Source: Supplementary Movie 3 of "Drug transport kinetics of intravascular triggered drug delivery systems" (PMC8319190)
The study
The authors build a computer model of carriers that release a drug inside tumor blood vessels when triggered, and compare it with intravital microscopy of mouse tumors. The carriers are temperature-sensitive liposomes loaded with carboxyfluorescein, a dye with negligible cell uptake that stands in for a drug.

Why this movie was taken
It is the dataset for the slow-release liposomes (sTSL); a companion movie shows a fast-release formulation. A Lewis lung carcinoma grows in a dorsal skinfold window chamber in an anaesthetised C57BL/6 mouse. Liposomes are injected intravenously, then the window is heated by a coil towards 41–42 °C for about 10 min and heating is stopped. Single panel, confocal. Green is carboxyfluorescein: quenched and dim inside liposomes, brighter once released. Images every 10 s, about 20 min in total, covering before, during and after heating; played at 6 frames/s. No clock, temperature or scale bar is visible in the frames supplied.

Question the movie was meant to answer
How does dye fluorescence inside and outside the tumor vessels change over time before, during and after heating?

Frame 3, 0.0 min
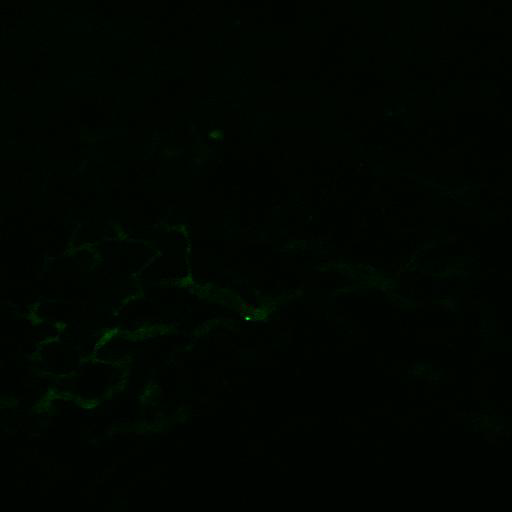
Liposomes filled with carboxyfluorescein are just reaching the blood vessels of a Lewis lung carcinoma. The tumor was blank until now, so this is probably the front of the injected bolus, caught while only part of the network has filled. The plasma signal is faint both because few liposomes have arrived and because concentrated dye quenches itself inside them. It traces thin, winding capillaries joining a few wider vessels, an irregular layout typical of tumors. The tissue between them is almost black, so little free dye has crossed the endothelium. No temperature is shown, so whether the window is already warming cannot be told. The isolated bright spots could be liposome clusters or phagocytes that have taken liposomes up; one frame cannot tell.

Liposomes, typically around 100 nm across, are largely held in the blood over minutes, whereas the small free dye can pass through vessel walls and diffuse among the tumor cells. Warming towards 41–42 °C should make the lipid bilayer permeable and unquench the dye. In other work a slow-release formulation needed about 63 s to release its dye and a fast one about 8 s, while plasma often crosses a tumor in seconds (PMC9856714), so much of a slow carrier's load should leave the heated segment before escaping. The experiment therefore tests how release, blood transit and wall permeability together set delivery, and whether dye that cells barely take up washes back out after heating stops.

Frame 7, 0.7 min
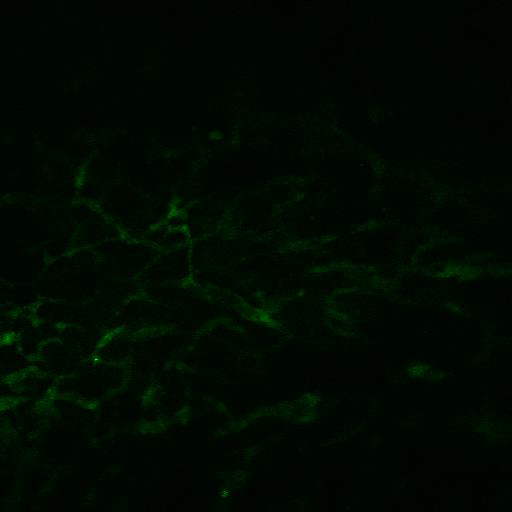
Liposomes wash into the tumor after injection. Vessels already faintly marked brighten more than threefold within 20 s, and many others that were invisible light up, including segments across the far side of the network; the rise then slows sharply by about 0.5 min. A fast rise that bends over fits a bolus reaching the tumor and mixing through the plasma, with later-filling segments perhaps fed by slower or longer paths. Early leakage or warming could contribute, but slow release should give a more gradual, continuing rise.

The tissue between vessels is still very dark, lifting only slightly beside the vessels, so the dye remains largely confined to the blood, as expected for intact liposomes.

The brightest speck of the first frame vanished within 10 s and others appear briefly elsewhere, so these are probably clumps or labelled cells carried by flow. The dimmer oval spot stays put and could still be trapped material or a phagocyte.

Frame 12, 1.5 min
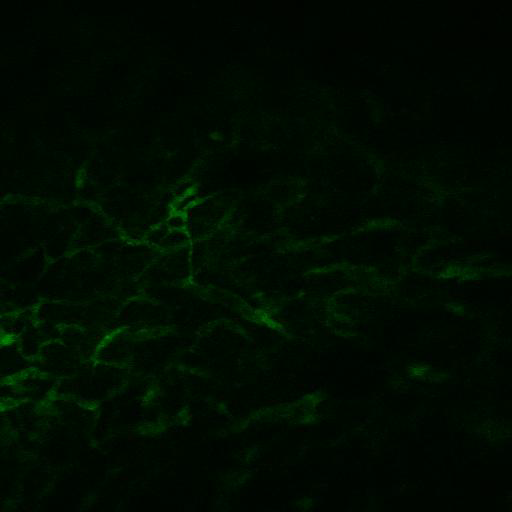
The tumor plasma keeps brightening after the bolus has arrived. Nearly every vessel segment gains, typically about 20% between 0.7 and 1.5 min, and the tissue around the vessels begins to lighten with them. Such a gradual, network-wide rise is what slow release should give, as dye leaving its liposomes loses its quenching and starts to cross the endothelium. Early warming could drive it, but leakage at body temperature or a late tail of mixing could too, and nothing in the frames gives the temperature. In companion recordings, injected free dye peaked in the vessels soon after arrival, and fast-release liposomes held a flat plasma level before their release began, so mixing alone is a weaker explanation.

The small knot of capillary loops gains two finger-like branches step by step between about 1.0 and 1.5 min. Slow or intermittent flow could deliver liposomes late to such branches, as is common in tumors, but a slight shift of the tissue through the thin confocal section would also reveal some vessels and hide others.

The vessel-poor region beyond the knot is still almost black. The bright specks are gone within one frame, consistent with passing particles, whereas the oval spot persists.

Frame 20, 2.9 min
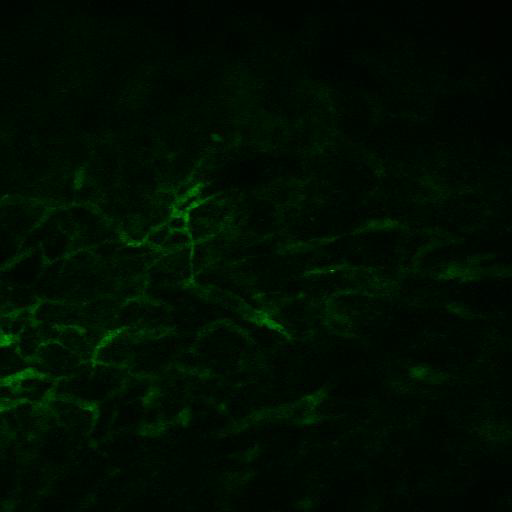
The tumor plasma is still gaining fluorescence, but more slowly: most vessel segments brighten by about a tenth between 1.5 and 2.9 min, and none clearly dims among those that stay in view. The tissue signal climbs faster in proportion, and a faint veil now spreads into the vessel-poor region beyond the capillary knot, whose signal above background rises by over half. This order, vessels first and the tissue farthest from them later, fits free carboxyfluorescein crossing the endothelium and diffusing outward. Slow release by warming would feed it, although leakage at body temperature could do the same.

The clearest local change is an oblique vessel beside the long winding one, which becomes visible at about 2.2 min and stays, while parts of the winding vessel fade. Late perfusion could explain the gain, but a gain paired with a loss and slightly altered outlines fits better with the tissue shifting through the optical section. That also makes late filling a weaker explanation for the earlier finger-like branches.

One bright speck holds its place in a vessel from 2.7 to 2.9 min; unlike the earlier transient ones, it may be a particle or cell briefly held at the wall.

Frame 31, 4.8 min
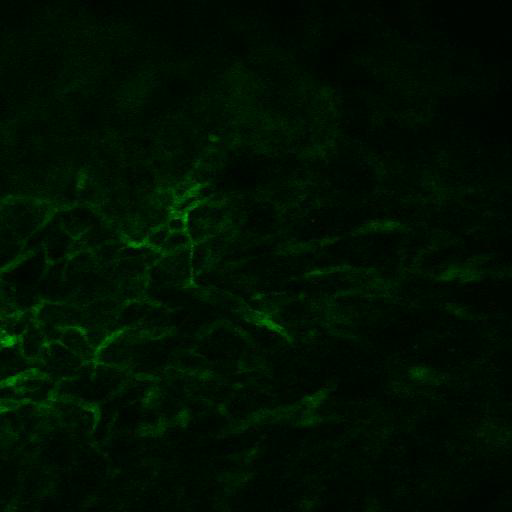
Dye keeps building up outside the tumor vessels while the plasma approaches a plateau. Main vessels gain only about 6% between 2.9 and 4.8 min, whereas the haze in the vessel-poor region beyond the capillary knot rises by nearly half, and the tissue among the vessels rises too. A tissue that goes on filling as its vessels level off is what extravasation of a small free dye should look like. Light from vessels outside the optical section could add to the haze, but haze made only of vessel light should level off with the vessels. The dye was probably freed by slow release during warming, with leakage at body temperature as the alternative.

A rounded patch beside the knot hardly gains any dye while the haze grows around it, so it may exclude dye or block light from below.

Fine capillary links emerge from about 3.8 min beside the knot and near the curved vessel, while a loop on the far side fades. These paired changes again favor slow tissue movement over new perfusion. The speck seen in a vessel at 2.9 min is gone by 3.2 min, so any wall attachment was brief; the oval spot persists.

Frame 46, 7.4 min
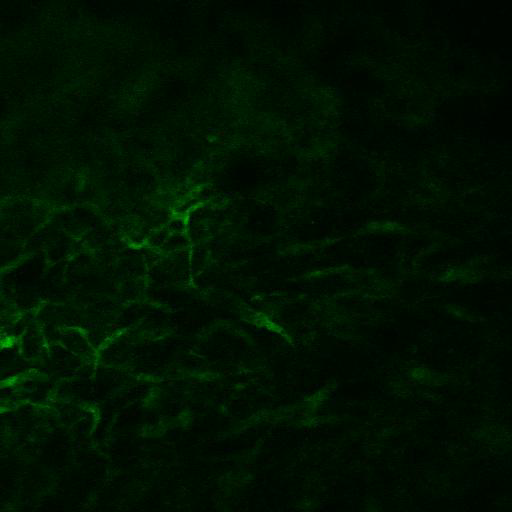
The tumor is probably still accumulating free dye outside its vessels while the plasma level stays flat. The haze in the vessel-poor tissue beyond the capillary knot grows by about a quarter between 4.8 and 7.4 min and broadens, yet the main vessels neither brighten nor dim overall. That strengthens the case for extravasation, because blur from vessels should follow their flat course, although a drifting focal plane could still add some light from deeper ones.

There is no burst of release. In the companion recording of fast-release liposomes the whole field flares some fortyfold within several minutes. With a slow-release carrier, most liposomes probably cross the tumor still loaded, and freed dye is carried off and diluted, so release, extravasation and washout in blood can balance at a modest plasma level. The plateau by itself does not show whether heating is on.

The curved vessel now meets a neighbor in a clear Y, while other links and part of the long winding vessel blur, again favoring tissue movement over new perfusion. A bright particle appears at 6.2 min in the wide vessel at the foot of the knot's trunk and is gone in the next frame, suggesting blood still flows there.

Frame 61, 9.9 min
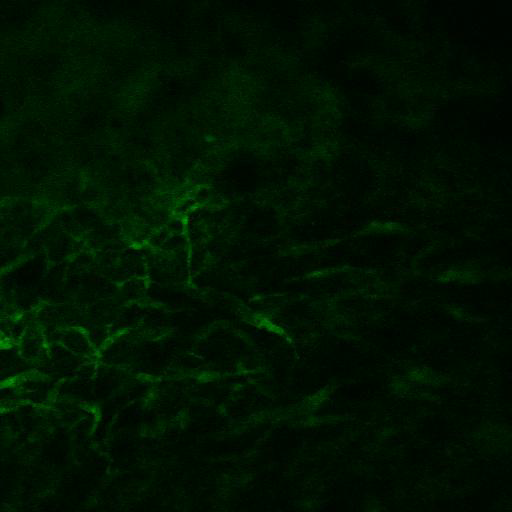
The tumor tissue is nearing a balance with its blood halfway through the recording. The main vessels hold their level between 7.4 and 9.9 min and the tissue among them has almost stopped gaining, but the haze in the vessel-poor region beyond the capillary knot still climbs by roughly a tenth. If the haze is extravasated carboxyfluorescein, tissue close to vessels fills early and then exchanges dye both ways, while tissue farther off keeps filling by diffusion. Poor cell uptake would keep that dye mobile in the interstitium. The rounded patch beside the knot stays dark as the haze next to it brightens, which makes haze spread evenly over the whole field unlikely, unless the patch also blocks light from below.

Fine capillary detail keeps changing. A side branch below the knot emerges around 8.2–8.5 min and persists, the Y-junction gains thin spokes by 9.9 min, and the knot's upper part dims slightly and resolves into small loops while its trunk holds. Slow tissue movement still explains these mixed gains and losses best, though late filling of the side branch remains possible.

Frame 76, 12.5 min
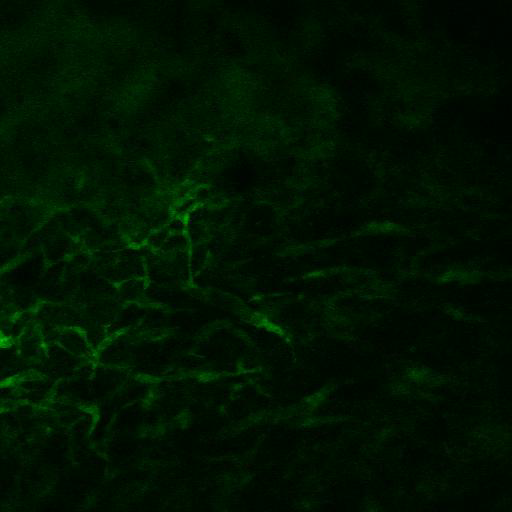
The tumor's vessels begin to brighten again, slightly but widely: about half of the measured segments gain more than 5% between 9.9 and 12.5 min and none loses that much. The tissue among them no longer gains and the haze beyond the capillary knot rises only a little more. In the first minutes vessels and tissue rose together; now only the vessels do, so this does not look like renewed delivery into the tissue. Vessels moving back toward the focal plane could brighten this way, and so could a gradual rise of unquenched dye in the circulation; the frames do not separate them.

A heating period of about 10 min in a 20-min recording should reach the midpoint or end near it, so warming may be stopping around now. No step in the signal marks it. A muted response fits slow release, because each liposome loses little dye per pass and what it frees is carried off and diluted. Uneven or insufficient warming could look the same.

The vascular layout is steadier than before. The Y-junction and the side branch below the knot persist, while faint twigs sharpen above the knot and beside its trunk, probably through small tissue shifts. The oval spot looks dimmer against the haze.

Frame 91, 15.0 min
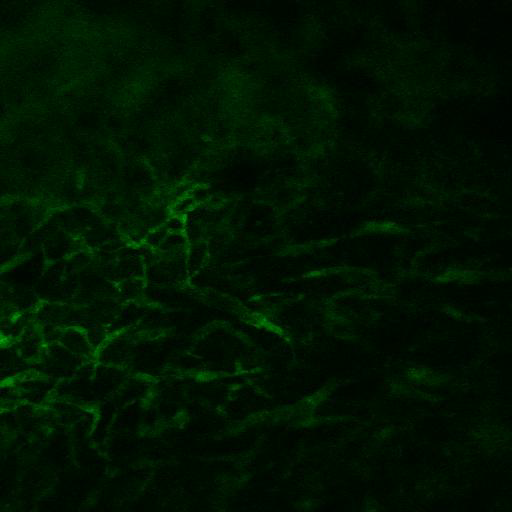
The tumor's vessels continue a slow, broad rise, with most segments gaining a further 7% or so by 15.0 min, while the tissue among them starts to slip back. The haze in the vessel-poor region beyond the capillary knot is close to its ceiling. Blood and tissue therefore move in opposite directions for the first time. A weak return of dye from tissue to blood, as expected once heating stops, would lower the tissue signal; it could hardly raise the plasma, because the freed dye is diluted into the whole circulation. Vessels coming back into focus would raise vessel signal and cut haze together, so the tissue decline is only a possible first sign of washout. Continued slow leakage from circulating liposomes could also lift the plasma.

The vessels stay open to view in the same layout. The twig beside the knot's trunk becomes a more continuous arc by 15.0 min, and the oblique vessel merges more visibly with a wide neighbor, while the trunk thins a little and the oval spot fades further. These mixed local changes again suggest slight tissue movement through the optical section rather than new perfusion.

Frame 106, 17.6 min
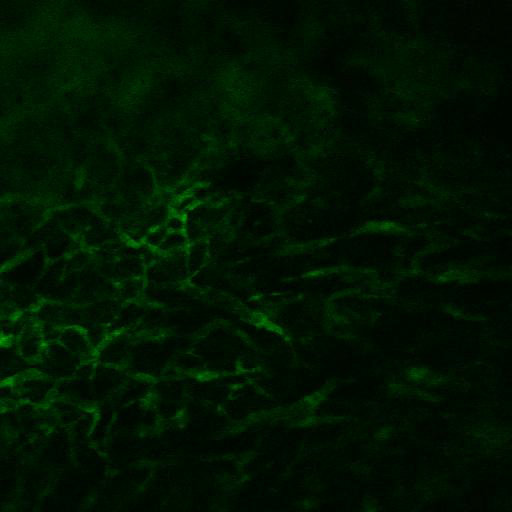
The tumor's vessels settle at a second plateau, with gains and losses now evenly split among segments between 15.0 and 17.6 min. The tissue among them keeps slipping back slightly, while the haze in the vessel-poor region beyond the capillary knot holds. By protocol heating has probably ended, yet no drop in the plasma marks it. In the companion recordings injected free dye was already fading from the vessels within minutes, and the fast-release signal halved in about a minute after its peak. A sustained vessel signal here therefore suggests that much of it comes from intact, long-circulating liposomes, or that slow leakage replaces what is cleared. Extravasated dye would need a steeper fall in plasma dye before it drained quickly back into the blood, which fits the slow loss near vessels and none farther away.

A twig above the knot sharpens and a thin arc on the far side of the network starts to show again where a vessel was visible in the first minutes, while the lower end of the side branch below the knot softens. The return of an early vessel fits tissue drifting back toward its first position. The oval spot has faded into the haze and can no longer be picked out clearly.

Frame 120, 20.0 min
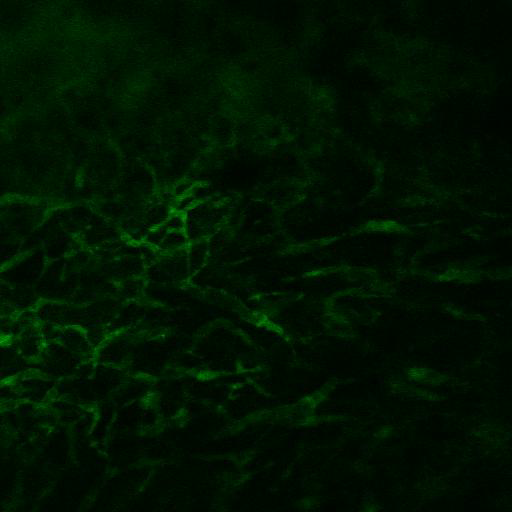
The tumor ends the recording with its blood near a steady state and its tissue losing dye only slowly. The main vessels keep the same level from 17.6 to 20.0 min, the haze in the vessel-poor region beyond the capillary knot persists, and the tissue among the vessels slips a little further. By protocol, heating should be over, so continued dye in the blood with no post-heating drop fits a circulating pool of mostly intact liposomes plus some diluted free dye. Plasma dye that stays high would oppose the return of extravasated carboxyfluorescein, which probably explains why washout is so weak. Small focal shifts could also trim the tissue signal.

Local changes again run in opposite directions. The thin arc on the far side of the network becomes clear by about 18.5 min and stays, and a branch on the knot's flank brightens, while a loop at the near edge and the side link below the knot fade. Tissue movement explains this better than lasting changes in perfusion.

Overall, the blood filled quickly, then brightened gradually over the first few minutes as dye built up in the tissue, and no burst followed. This fits slow release, but without temperature readings, body-temperature leakage or weak heating remains possible.

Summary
Tumor vessels carry liposomes packed with self-quenched carboxyfluorescein. Warming should let the dye leak out and brighten, and small free dye can then cross the endothelium into tissue. At 0.0 min the bolus was just arriving in a blank field; vessel signal rose more than threefold within 20 s and bent over by about 0.5 min. Nearly all vessels then kept brightening, by about 20% from 0.7 to 1.5 min and more slowly to 4.8 min, before holding level to 9.9 min. The tissue began to lighten with them by 1.5 min. Close to vessels it levelled off at about 10 min, whereas the vessel-poor region rose later and kept climbing to about 15 min. This lag, and the continued rise while the vessels were flat, support extravasation and diffusion of free dye over out-of-focus vessel light alone. From about 11 to 16 min most vessels gained a further 10–15%, while tissue among them fell slightly; returning focus or more unquenched dye in the circulation could explain it. Both then stayed nearly level to 20.0 min. Most fine vessels that came and went did so probably through tissue movement: the network drifted until about 10 min, then moved partly back, and an arc seen in the first minutes reappeared by about 18.5 min.

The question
Partly answered. Inside the vessels, fluorescence jumps as the bolus arrives (0.0 to 0.5 min), rises gradually (0.7 to 4.8 min), holds (4.8 to 9.9 min), rises modestly again and ends level (15.0 to 20.0 min). Outside, it starts almost black, rises steadily for about 10 min (up to 15 min far from vessels) and then falls only weakly, about 14% by 20.0 min among the vessels. There is no burst and no fast washout. The companion fast-release recording, by contrast, flares some fortyfold, and its tissue signal then falls by roughly nine tenths. The early joint rise of blood and tissue is the best candidate for heat-triggered release, but no temperature or heating mark is visible and no step dates the heating. The movie also cannot separate released dye from intact liposomes in plasma. Slow release fits, and in other work a slow-release carrier gave a much lower tissue plateau than a fast one (PMC9856714), but weak heating or leakage at body temperature also fit.

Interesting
The haze is patchy: it ends about twice as strong in the vessel-poor region beyond the capillary knot as in tissue on the far side. Wall permeability or drainage may differ locally. Confidence is low to moderate, since depth and illumination could do the same. Z-stacks with a co-injected large dextran confined to the blood would test it.

A rounded patch beside the knot gains almost no dye from 2.9 to 20.0 min while the haze around it rises. It could be a dense cell cluster, fat or another structure that excludes dye, or something blocking light. That it stays dark is fairly certain; its identity is not. Nuclear and lipid stains with a depth series would help.

The oval spot, bright before most vessels filled, shifts relative to nearby vessels, loses about half its contrast after 10 min and is no longer distinct by 17.6 min. It could be a phagocyte that moves or loses signal, or trapped material; bleaching or focus change would also fit. The fading is fairly certain, its cause is not. A macrophage reporter mouse imaged before injection would show whether it is a cell and whether its signal predates the liposomes.

